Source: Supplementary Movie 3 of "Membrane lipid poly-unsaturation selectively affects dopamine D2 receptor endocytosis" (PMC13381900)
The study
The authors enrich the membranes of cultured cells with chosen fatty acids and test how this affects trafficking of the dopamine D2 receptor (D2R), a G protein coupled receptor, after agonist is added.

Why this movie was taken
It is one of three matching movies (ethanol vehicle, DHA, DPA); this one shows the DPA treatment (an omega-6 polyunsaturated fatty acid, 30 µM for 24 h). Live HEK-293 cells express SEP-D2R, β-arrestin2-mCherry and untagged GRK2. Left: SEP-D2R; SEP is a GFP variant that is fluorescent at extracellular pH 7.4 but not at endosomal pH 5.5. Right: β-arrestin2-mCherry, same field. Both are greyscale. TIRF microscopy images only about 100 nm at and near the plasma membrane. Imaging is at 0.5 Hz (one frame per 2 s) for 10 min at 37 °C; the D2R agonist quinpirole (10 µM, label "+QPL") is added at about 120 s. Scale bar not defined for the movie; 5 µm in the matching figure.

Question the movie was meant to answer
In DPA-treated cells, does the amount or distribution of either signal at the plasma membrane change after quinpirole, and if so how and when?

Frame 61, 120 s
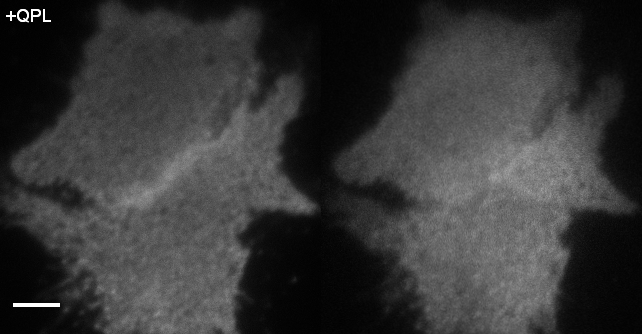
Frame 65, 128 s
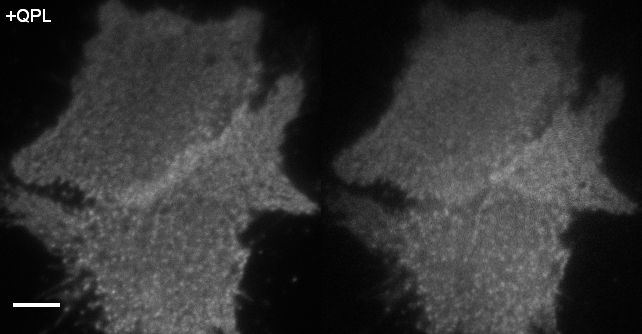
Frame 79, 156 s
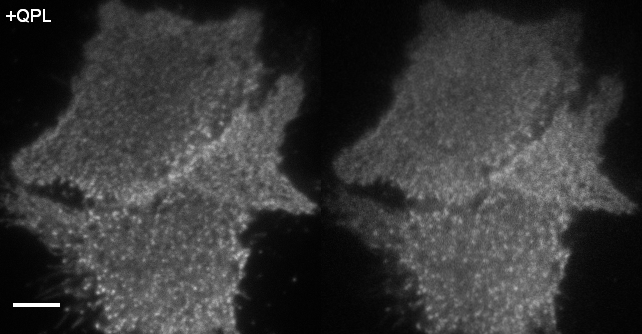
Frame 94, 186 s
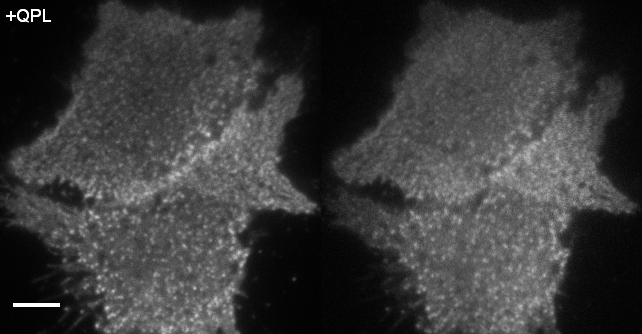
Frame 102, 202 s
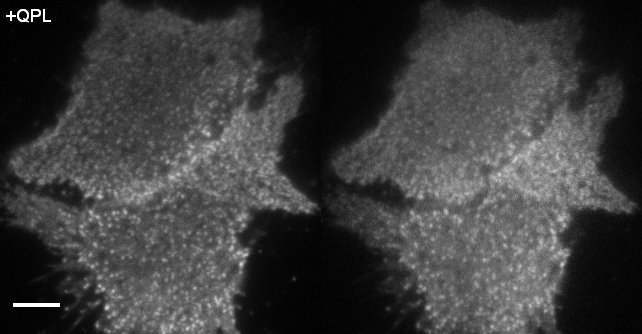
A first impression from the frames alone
Quinpirole loads receptor and arrestin into places already faintly marked before agonist. Seen: in the lower cell, puncta of both proteins appear within 2–4 s of the jolt at 120 s, many sites at once. In the earlier analysis about half of the bright sites coincided with a faint pre-agonist spot, against about 7% by chance. Known: GPCR–arrestin complexes can be captured by existing clathrin-coated pits. Inference: the resting membrane already sets where D2R will be captured, and some sites may hold a little receptor and arrestin before agonist. The less interesting explanation is membrane relief: spots closer to the glass look brighter in both channels before and after.

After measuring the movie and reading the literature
Drug gathers receptors at spots already faintly marked
When the drug arrives, about two thirds of the spots where the dopamine receptor and its partner arrestin gather in this cell were already slightly bright beforehand, as would be expected, though it was not tested here, if both are caught by clathrin pits that were already there.

Clathrin-coated structures stud the underside of a resting cell, and an activated receptor bound to arrestin is thought to be trapped in those already present. The first reader suspected that this movie shows it without a clathrin label. The two tests that would decide, a clathrin label and an inert membrane marker, cannot be run here, so the pattern is seen and its cause is inferred.

The pattern is real. In the lower DPA cell, 61-72% of about 125 puncta lie within two pixels of a resting spot, against 9-10% by chance. The sites are marked in the first 20 s of the movie. Growth shows about 4 s after the jolt and is half complete at 12-14 s. Coincidence exceeds chance in six of six fields: two DPA cells, ethanol, DHA, the pulsed-pH D2R cell and one beta2-adrenergic field, usually at a lower rate. Single fields cannot compare treatments.

Coincidence alone proves little: in movie 4 it is high before the receptor loads. The stricter test asks where the increase falls. Resting arrestin predicts the receptor's gain in five of five D2R fields, and better than the resting receptor does. In the main movie, resting maxima gain while minima do not, and immobile dots do not gain, which excludes refocusing there.

Several results cut the other way. Arrestin's own gain is predicted in only three of six fields. In ethanol and DHA, gains at resting receptor maxima and losses at minima are nearly symmetric. The main cell's sites brighten slowly before any agonist. Resting channels resemble each other closely (r 0.86), so relief probably contributes. Between 28 and 39% of puncta in the main lower cell were unmarked, and marked ones gained no more than these: the mark says where, not how much.

Capture by existing clathrin structures is still the best explanation, at about 75%. The paper shows D2R clustering at clathrin, similar clathrin cluster number with and without quinpirole, and slight D2R enrichment there at rest. Its text calls the resting receptor homogeneous, Fig. 6 subtracts the resting signal, and Fig. 7C shows faint resting stripes without comment. Arrestin-promoted clustering into preexisting pits is already stated for this receptor class and shown for the mu-opioid receptor (PMC3470869).

So this is a largely expected result in a new receptor. What is left as new is the count of sites marked at rest. Whether arrestin truly sits there before agonist remains open, since topography can mimic clustering.

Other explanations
1. Membrane relief alone: about 15% as the full explanation, and probably part of the resting contrast. For: resting channels highly correlated in the main cell (r 0.86), static pattern, high coincidence in movie 4 before loading, no inert marker. Against: fixed relief gives constant relative contrast, but contrast rises 2-3 fold at the spots, and arrestin adds prediction beyond receptor. Coated pits are themselves relief, so the two overlap.
2. Refocusing or contrast scaling: under 5% in the main movie (dots did not gain; maxima gain more than minima lose). Not excluded as a contributor in ethanol, DHA and movie 4, where no immobile dot was measured.
3. Camera pattern or bleed-through: under 5%. Resting arrestin, on a separate camera, predicts the receptor gain, and movies 1 and 2 needed a 2 px realignment to show it. Bleed-through was not measured.
4. Puncta only at newly formed pits: rejected for the majority in the main lower cell; the 28-39% unmarked (57-80% in the ethanol and DHA cells) could be new pits or faint old ones.
5. Agonist leak from the misplaced label (about 68 s): no step there, spots present at 0 s.

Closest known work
Nearest: PMC3470869 (opened): states that endocytosis of seven-transmembrane receptors begins with arrestin-promoted clustering of activated receptors into preexisting coated pits (citing Santini 2002, not opened), and its legend describes a TIRF series of mu-opioid receptors clustering into preexisting pits. Same mechanism. Left as new: D2R, and a count of capture sites already faintly marked in the receptor and arrestin images themselves. 
Others: PMC4227836 (opened): SEP-CB1R and arrestin enter clathrin pits on agonist; no resting-spot test in the passages read. PMC9681205 (opened): beta2AR and arrestin at clathrin before and after agonist; none in the passages read. PMC11217499 (opened): topography mimics clustering; gives the membrane-marker correction needed here. PMC2731173 (opened): pits and plaques. PMC5589927 (title and opening only): TIRF of D2 receptor internalisation.

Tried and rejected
Refocusing as the cause in the main movie (dots). Agonist leak at the misplaced label. First cross-channel values for movies 1 and 2 were spoiled by a 2 px offset and redone. "Marked sites load more": rejected, equal gain among puncta. Coincidence as sufficient evidence: rejected, high in movie 4 before loading, so the increment test was used; that test in turn failed for arrestin in DHA, movie 4 and movie 6. Transferrin movie: script failed, not pursued. One search for resting arrestin at clathrin returned no direct report among the titles shown, which is weak evidence of absence.

